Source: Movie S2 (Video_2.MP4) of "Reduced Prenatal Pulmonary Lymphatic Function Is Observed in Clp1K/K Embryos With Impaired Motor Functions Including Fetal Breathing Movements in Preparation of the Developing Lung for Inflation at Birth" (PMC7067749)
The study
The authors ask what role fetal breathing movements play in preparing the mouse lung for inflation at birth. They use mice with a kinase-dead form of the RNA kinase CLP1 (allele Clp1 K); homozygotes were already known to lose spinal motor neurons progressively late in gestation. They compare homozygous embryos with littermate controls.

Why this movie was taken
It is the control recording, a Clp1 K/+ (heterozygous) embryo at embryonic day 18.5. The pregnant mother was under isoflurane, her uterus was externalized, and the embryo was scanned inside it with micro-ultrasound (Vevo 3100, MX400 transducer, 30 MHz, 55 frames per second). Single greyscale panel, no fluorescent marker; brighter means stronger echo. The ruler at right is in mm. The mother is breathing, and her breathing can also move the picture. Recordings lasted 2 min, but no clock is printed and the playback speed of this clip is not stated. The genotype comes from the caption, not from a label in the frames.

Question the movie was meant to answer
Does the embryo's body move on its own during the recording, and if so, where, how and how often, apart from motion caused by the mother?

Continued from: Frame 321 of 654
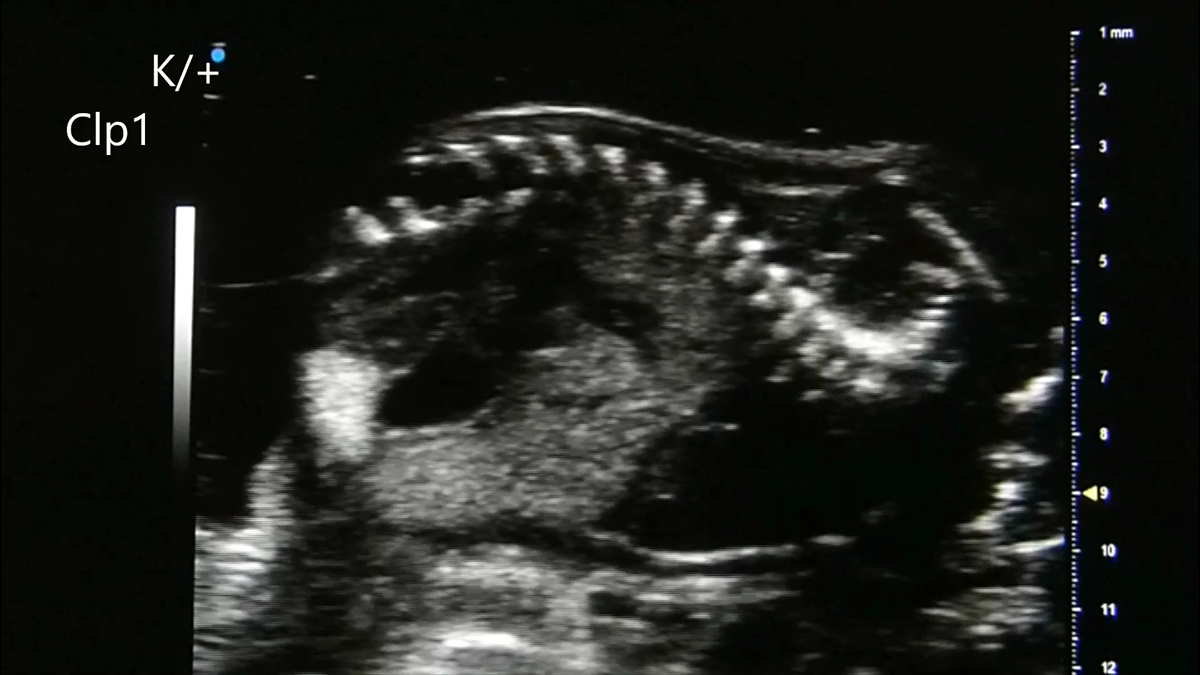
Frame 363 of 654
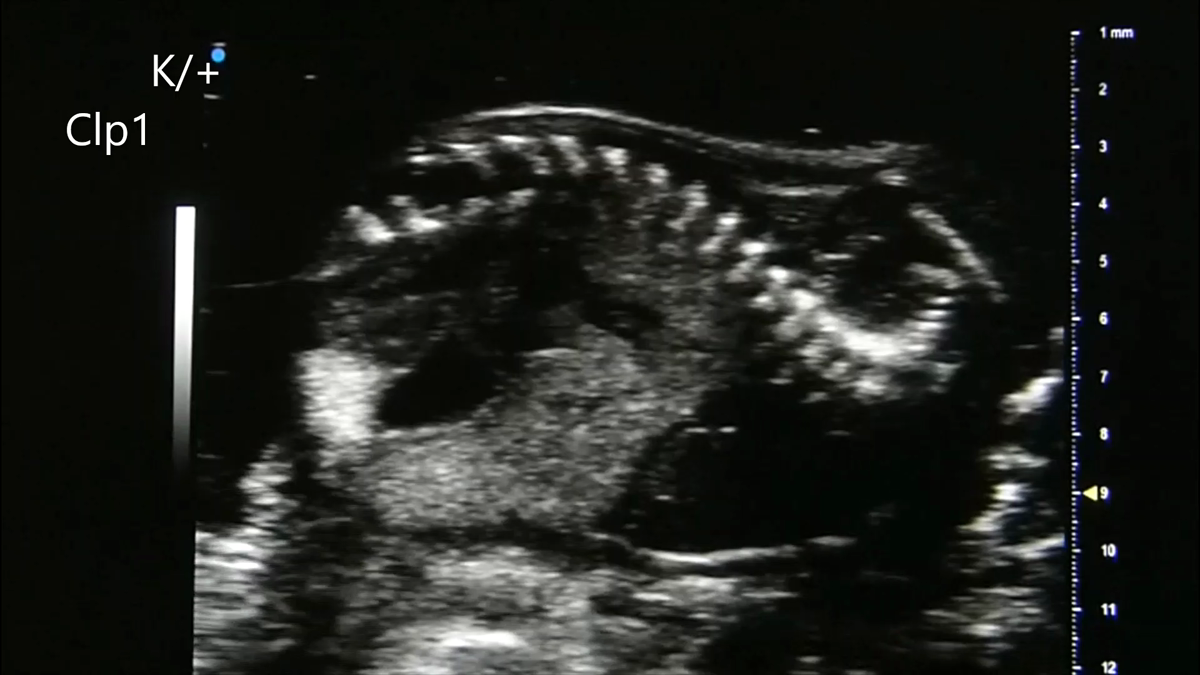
The embryo finishes riding out the latest external push and then makes another small movement inside the trunk. The crest of the maternal breath falls at 323 to 325, with the outside tissue about 1.5 mm high and the viscera 0.3 to 0.4 mm; by 328 to 329 the probable liver and ventral echo are in place, while the outer tissue stands about 0.2 mm above its resting level.

At 341 to 345 the liver slides about 0.1 mm away from the ribs, toward the belly and lower trunk, then returns by about 349. The vertebral and rib echoes, ventral echo and outside tissue scarcely move, so the force acts within the embryo. A diaphragm contraction driven by phrenic motor neurons is the likeliest cause I can offer; a heartbeat would recur far more often, but stomach or gut movement is possible.

The spinal separation of the trunk episodes does not occur in this pause, so it is not a fixed part of each maternal cycle. That fits an occasional fetal movement.

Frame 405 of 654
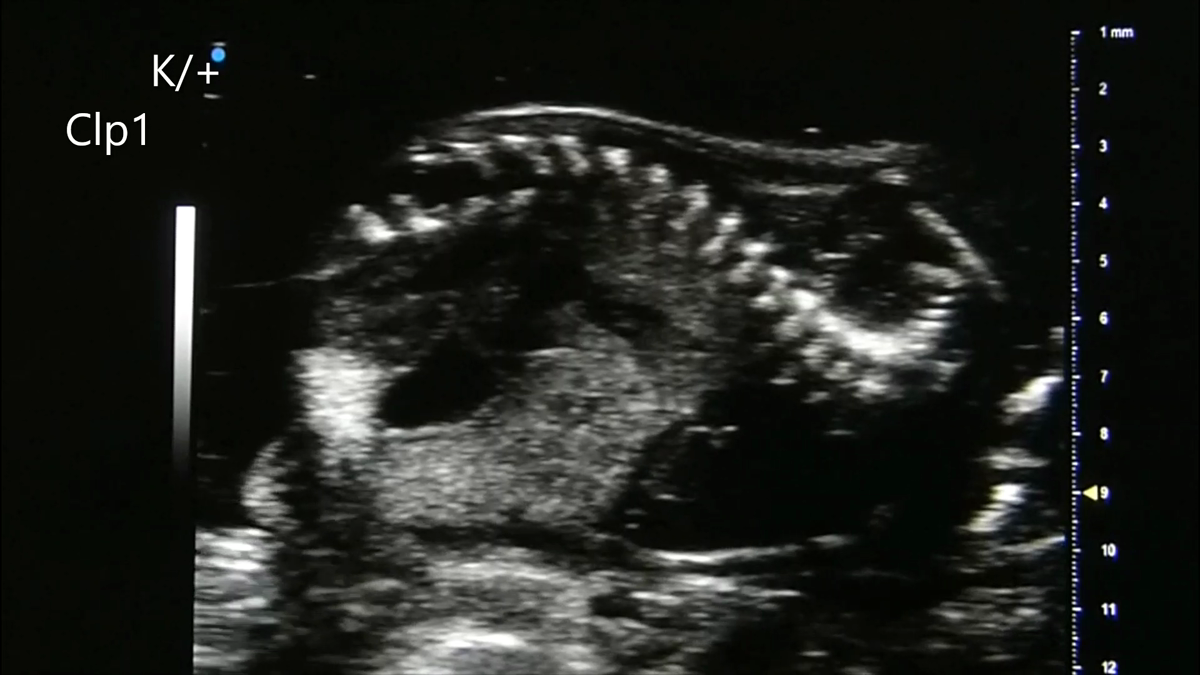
The embryo absorbs one more external push and then moves its liver slightly in the rest that follows. The push crests at 367; at 369 to 370 the tissue outside the body wall still stands more than 1 mm high, the floor of the echo-poor pocket about 0.3 mm and the strong ventral echo about 0.2 mm. The vertebral and rib echoes stay in line. All are back near their resting positions by 377. This is the ninth push, averaging one per 43 frames or so, which again suits the anesthetized mother's breathing.

At 379 to 383 the probable liver slides about 0.07 mm away from the ribs and largely returns within a few frames, with no trunk bend. Earlier slides fell at different delays after a push, so this is probably an internal movement, perhaps a single fetal breath, rather than an echo of the maternal one.

The small projection beside the ventral echo also changes, gradually rounding into a smooth crescent. A membrane or tissue fold relaxing after recoil would explain this slow change, though a limb tip shifting through the plane remains possible.

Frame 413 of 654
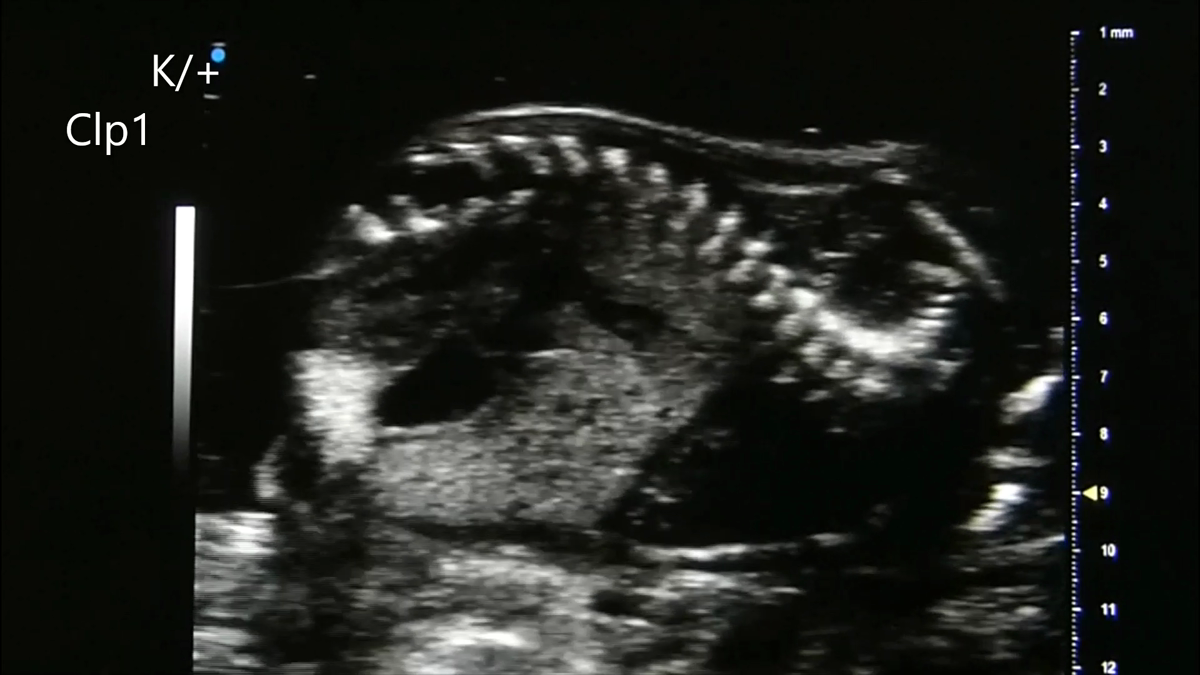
The embryo takes a tenth external push and recoils almost completely within about eight frames, again adding no recognizable movement of its own. By 408 the tissue outside the body wall has heaved more than 1 mm toward the back, while the floor of the echo-poor pocket, where it meets the probable liver, rises only about 0.4 mm and the strong ventral echo about 0.3 mm. The lower spine rises about 0.2 mm, and the vertebral and rib echoes keep their line. By 412 to 413 the organs are nearly back in place, but the outer tissue still stands about 0.2 to 0.3 mm high, the same lagging recoil as before.

A brief thrust followed by a long pause, on the same cycle of just over 40 frames, suits the breathing of an anesthetized mother. The small projection vanishes at the crest and returns narrower, which favours a fold reshaped by pressure over a limb tip. Dark specks in the liver look clearer afterward, perhaps vessels brought into a slightly shifted plane.

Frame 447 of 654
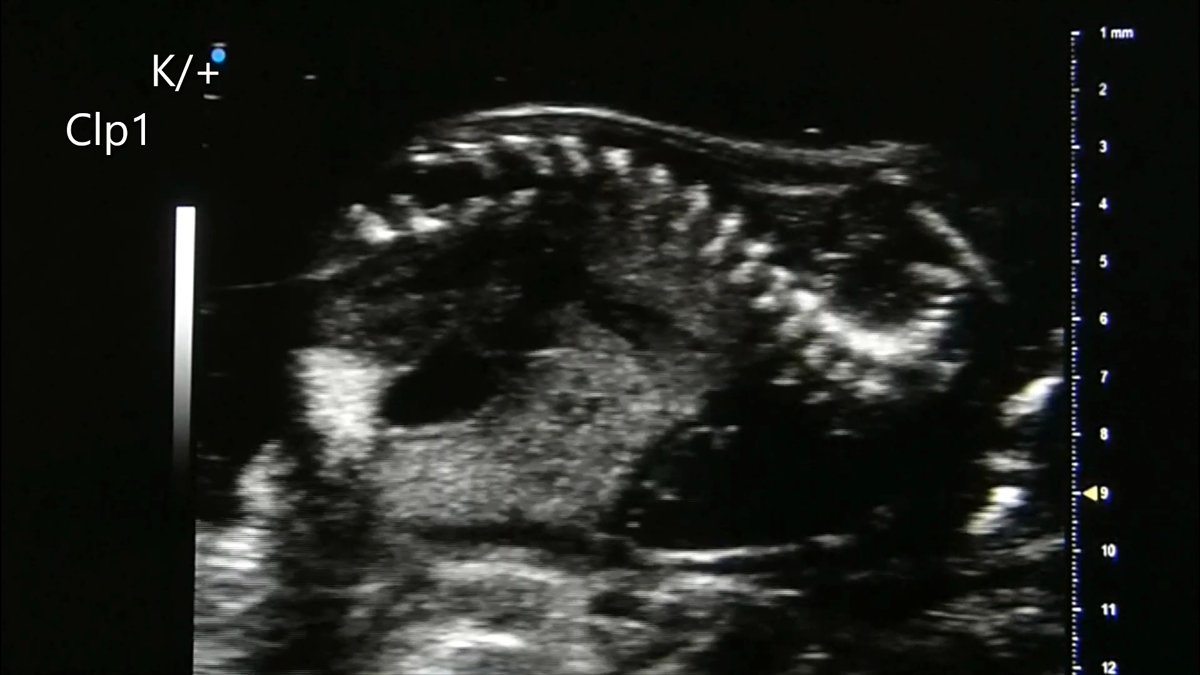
The embryo finishes recoiling and then rests, apart from one more brief movement of its liver. By 419 the tissue outside the body wall has dropped its last 0.2 to 0.3 mm, and from 421 to 435 the vertebral and rib echoes, probable liver and echo-poor pocket hold nearly still. At 439 to 443 the liver alone slides nearly 0.1 mm away from the ribs, then returns by about 447. This comes late in the pause, about 30 frames after the crest, whereas earlier slides came after 12 to 24, so it is probably not tied to the maternal breath. A single fetal diaphragm contraction remains the likeliest reading. No trunk bend occurs in this rest.

At 447 the outside tissue is smeared and its edge bowed, while the liver edge and strong ventral echo have risen less than 0.1 mm and the spine has not moved. Roughly 40 frames after the last push, this is probably the start of an eleventh maternal breath, with motion again strongest outside the embryo.

The small projection regains its rounded shape by 419 and keeps it until this push, further favouring a tissue fold over a moving limb.

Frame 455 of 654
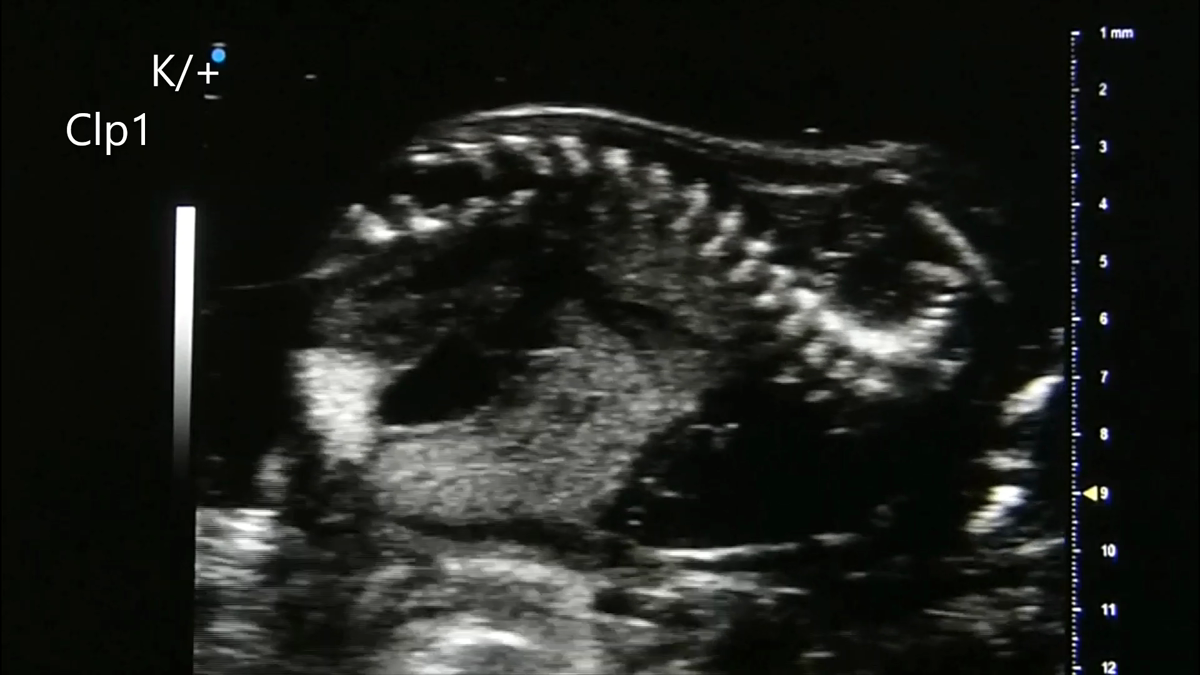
The embryo rides an eleventh external push from start to near-complete recoil, again adding no trunk, limb or breathing movement that I can identify. From 447 to 449 the tissue outside the body wall rises about 0.5 mm, the edge of the probable liver only about 0.15 mm, which confirms that 447 was a push beginning. By 451 the outer tissue is up about 1.5 mm, the floor of the echo-poor pocket about 0.4 mm and the strong ventral echo about 0.3 mm, while the lower spine rises about 0.25 mm and the ribs about 0.1 mm. The probable liver is lifted from below, opposite to the small slides seen between pushes, so the organ is being loaded from outside rather than displaced by the fetal diaphragm.

Recoil has begun by 452 to 453. At 455 the viscera are back, with only the outer tissue still slightly high. Coming about 43 frames after the last crest, this again suits a maternal breath. The small projection disappears and returns with the push, as a passive fold would.

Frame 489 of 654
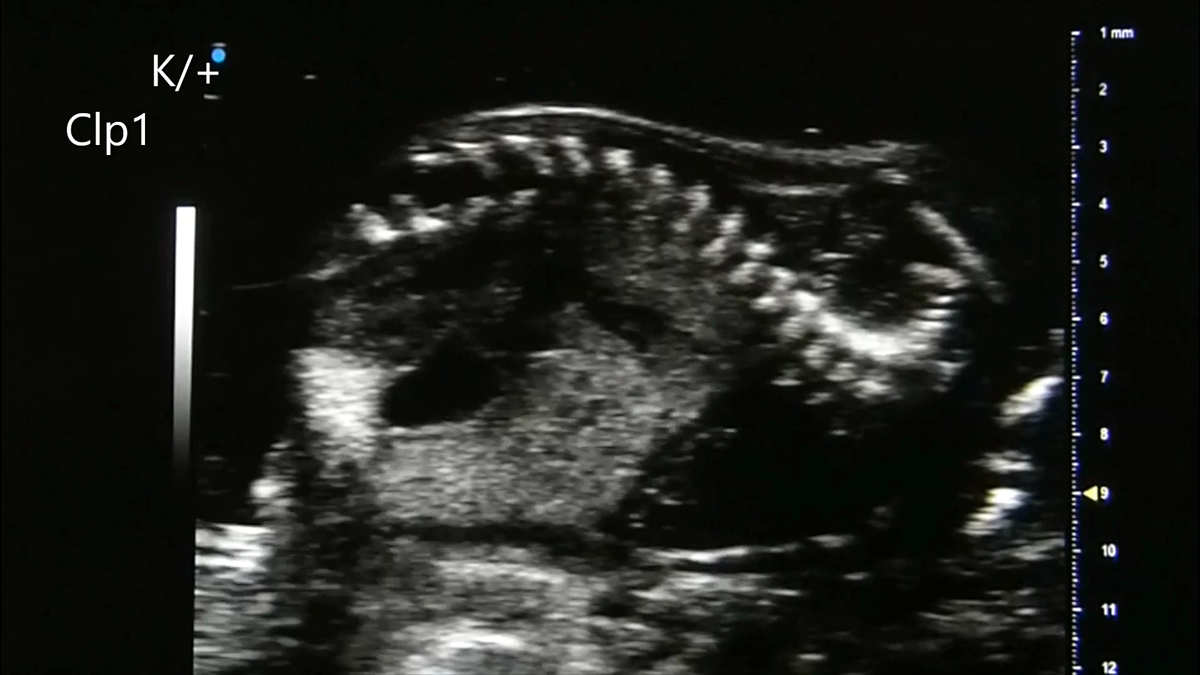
The embryo finishes recoiling from the eleventh push and then rests, apart from a brief liver movement. The outer tissue drops its last 0.3 mm by 461. At 463 to 467 the probable liver slides about 0.09 mm away from the ribs and returns by about 471, with the vertebral and rib echoes nearly still. It follows the slide near 441 by only about 24 frames, across a maternal push, so its timing looks irregular and fetal, probably another single diaphragm contraction. No trunk bend occurs in this rest.

One small structure also changes during this quiet. Beside the strong ventral echo, the projection is a tall crescent at 461 to 466 but a shorter, lower spot by 472 to 475, while its neighbours stay put. I leaned on its following the pushes to call it a passive fold; a change in mid-pause weakens that argument. A membrane drifting in fluid still seems likeliest, but a limb or tail tip leaving the plane is possible.

At 489 tissue beneath the ventral echo smears slightly, perhaps the next maternal breath beginning, but the outer edge has not clearly risen.

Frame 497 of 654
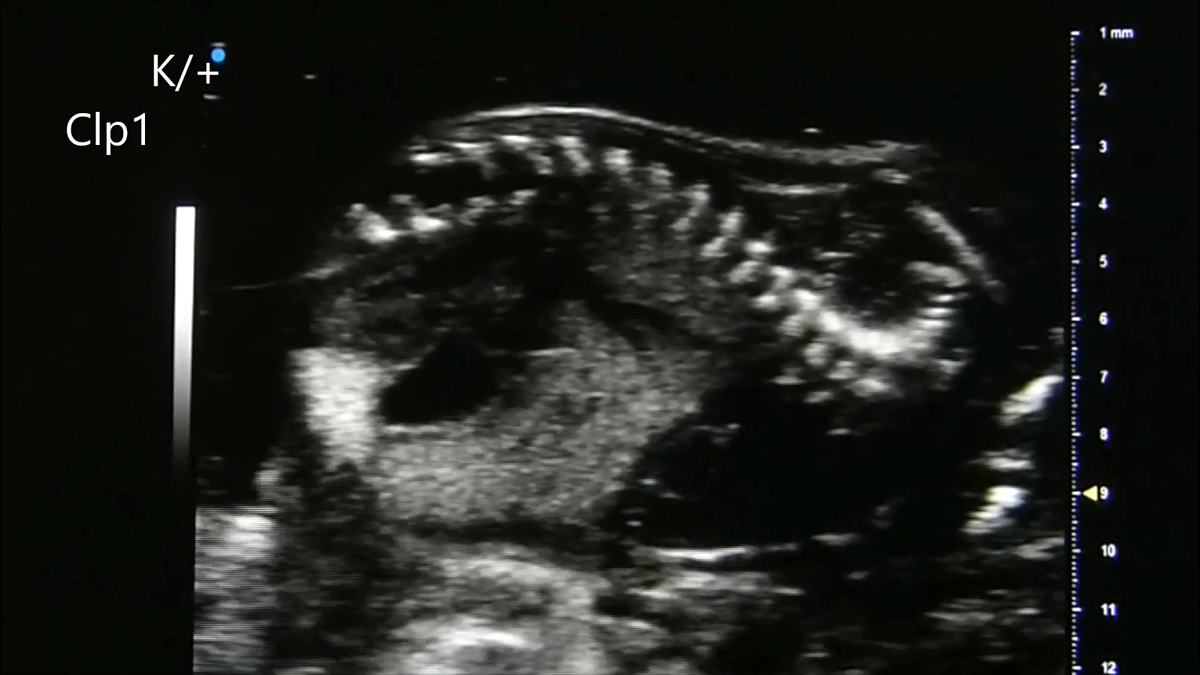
The embryo rides out a twelfth external push and recoils within eight frames, again adding no trunk, limb or breathing movement that I can identify. At 492 the tissue outside the body wall stands more than 1 mm higher, the floor of the echo-poor pocket only about 0.4 mm and the strong ventral echo about 0.3 mm, while the vertebral and rib echoes keep their line. The probable liver's underside rises along with its upper surface, as expected if force enters from below. By 496 the viscera are back in place, with the outer tissue still about 0.3 mm high.

Twelve pushes now average about 43 frames apart, so the maternal breathing explanation is strong even without a clock. The smear at 489 was at most the very start of this breath.

The small projection disappears at the crest and returns near its old position, dimmer and broader. That fits a displaced fold, though it does not explain the projection's earlier change in mid-pause.

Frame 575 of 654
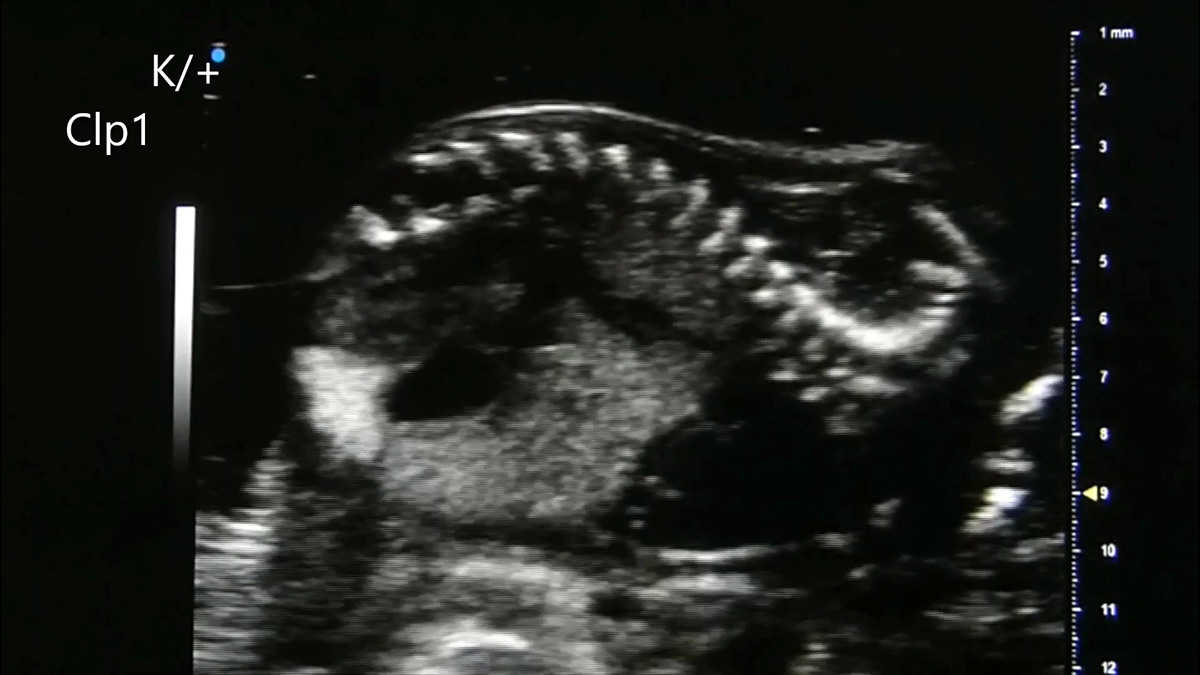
The embryo bends and rolls its trunk a third time, as it did at 53 and 264. Before that, at 509 to 513, the probable liver slides about 0.07 mm away from the ribs and returns, another possible fetal breath, and a thirteenth external push crests at 535. The viscera and outer tissue have recovered by 543 to 545. From 545 the lower spine rises about 0.5 mm toward the back and shifts as far toward the ribs, reaching its limit by about 551 to 557, while the ventral echo sinks about 0.4 mm and the liver bunches into a steep lobe. The spine separates into a smooth arc and a second row of echoes.

The outer tissue is almost still throughout, which favours spinal motor neurons driving axial muscle. New echoes appear in the trunk above the ventral echo, probably structures rotated into the plane, so I cannot separate rolling from flexion or extension.

The posture relaxes from about 559 and is nearly recovered by 571 to 573, before the push starting at 575. No maternal breath is therefore needed to roll the body back. A uterine contraction remains possible.

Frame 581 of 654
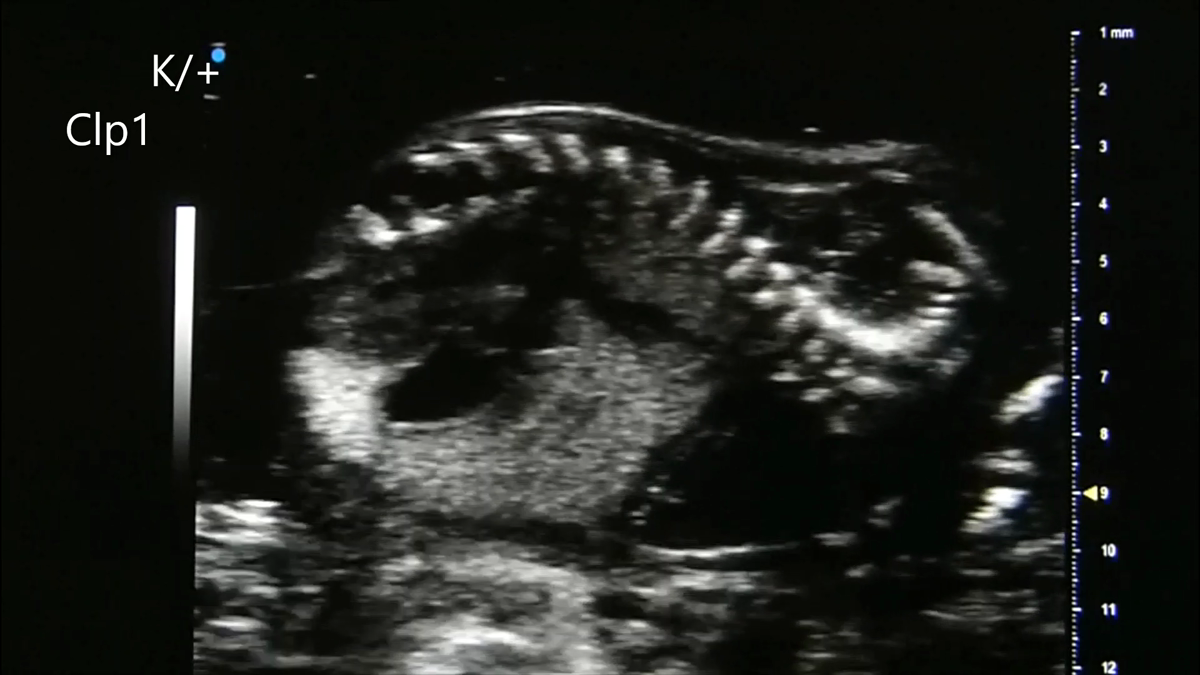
The embryo rides a fourteenth external push and recoils, and its trunk posture is not re-rolled by it. The smear at 575 was the push starting. By 576 to 577 the tissue outside the body wall has jumped about 1.5 mm toward the back, against about 0.4 mm for the floor of the echo-poor pocket and 0.3 mm for the strong ventral echo. The probable liver is lifted along with them, as expected if force enters from below. All stay raised through 579, then drop back, leaving the outer tissue slightly high at 581.

The lower spine rises by about 0.25 mm and returns, and the vertebral and rib echoes keep their arrangement throughout. A maternal breath of ordinary size therefore lifts the spine briefly without bending or turning it, which fits the earlier trunk roll needing another cause, probably fetal axial muscle or a uterine contraction.

The cleft between the liver and the tissue near the spine looks clearer afterward, as it did at 197, probably because the viscera resettled slightly. I see no fetal breath or limb movement.

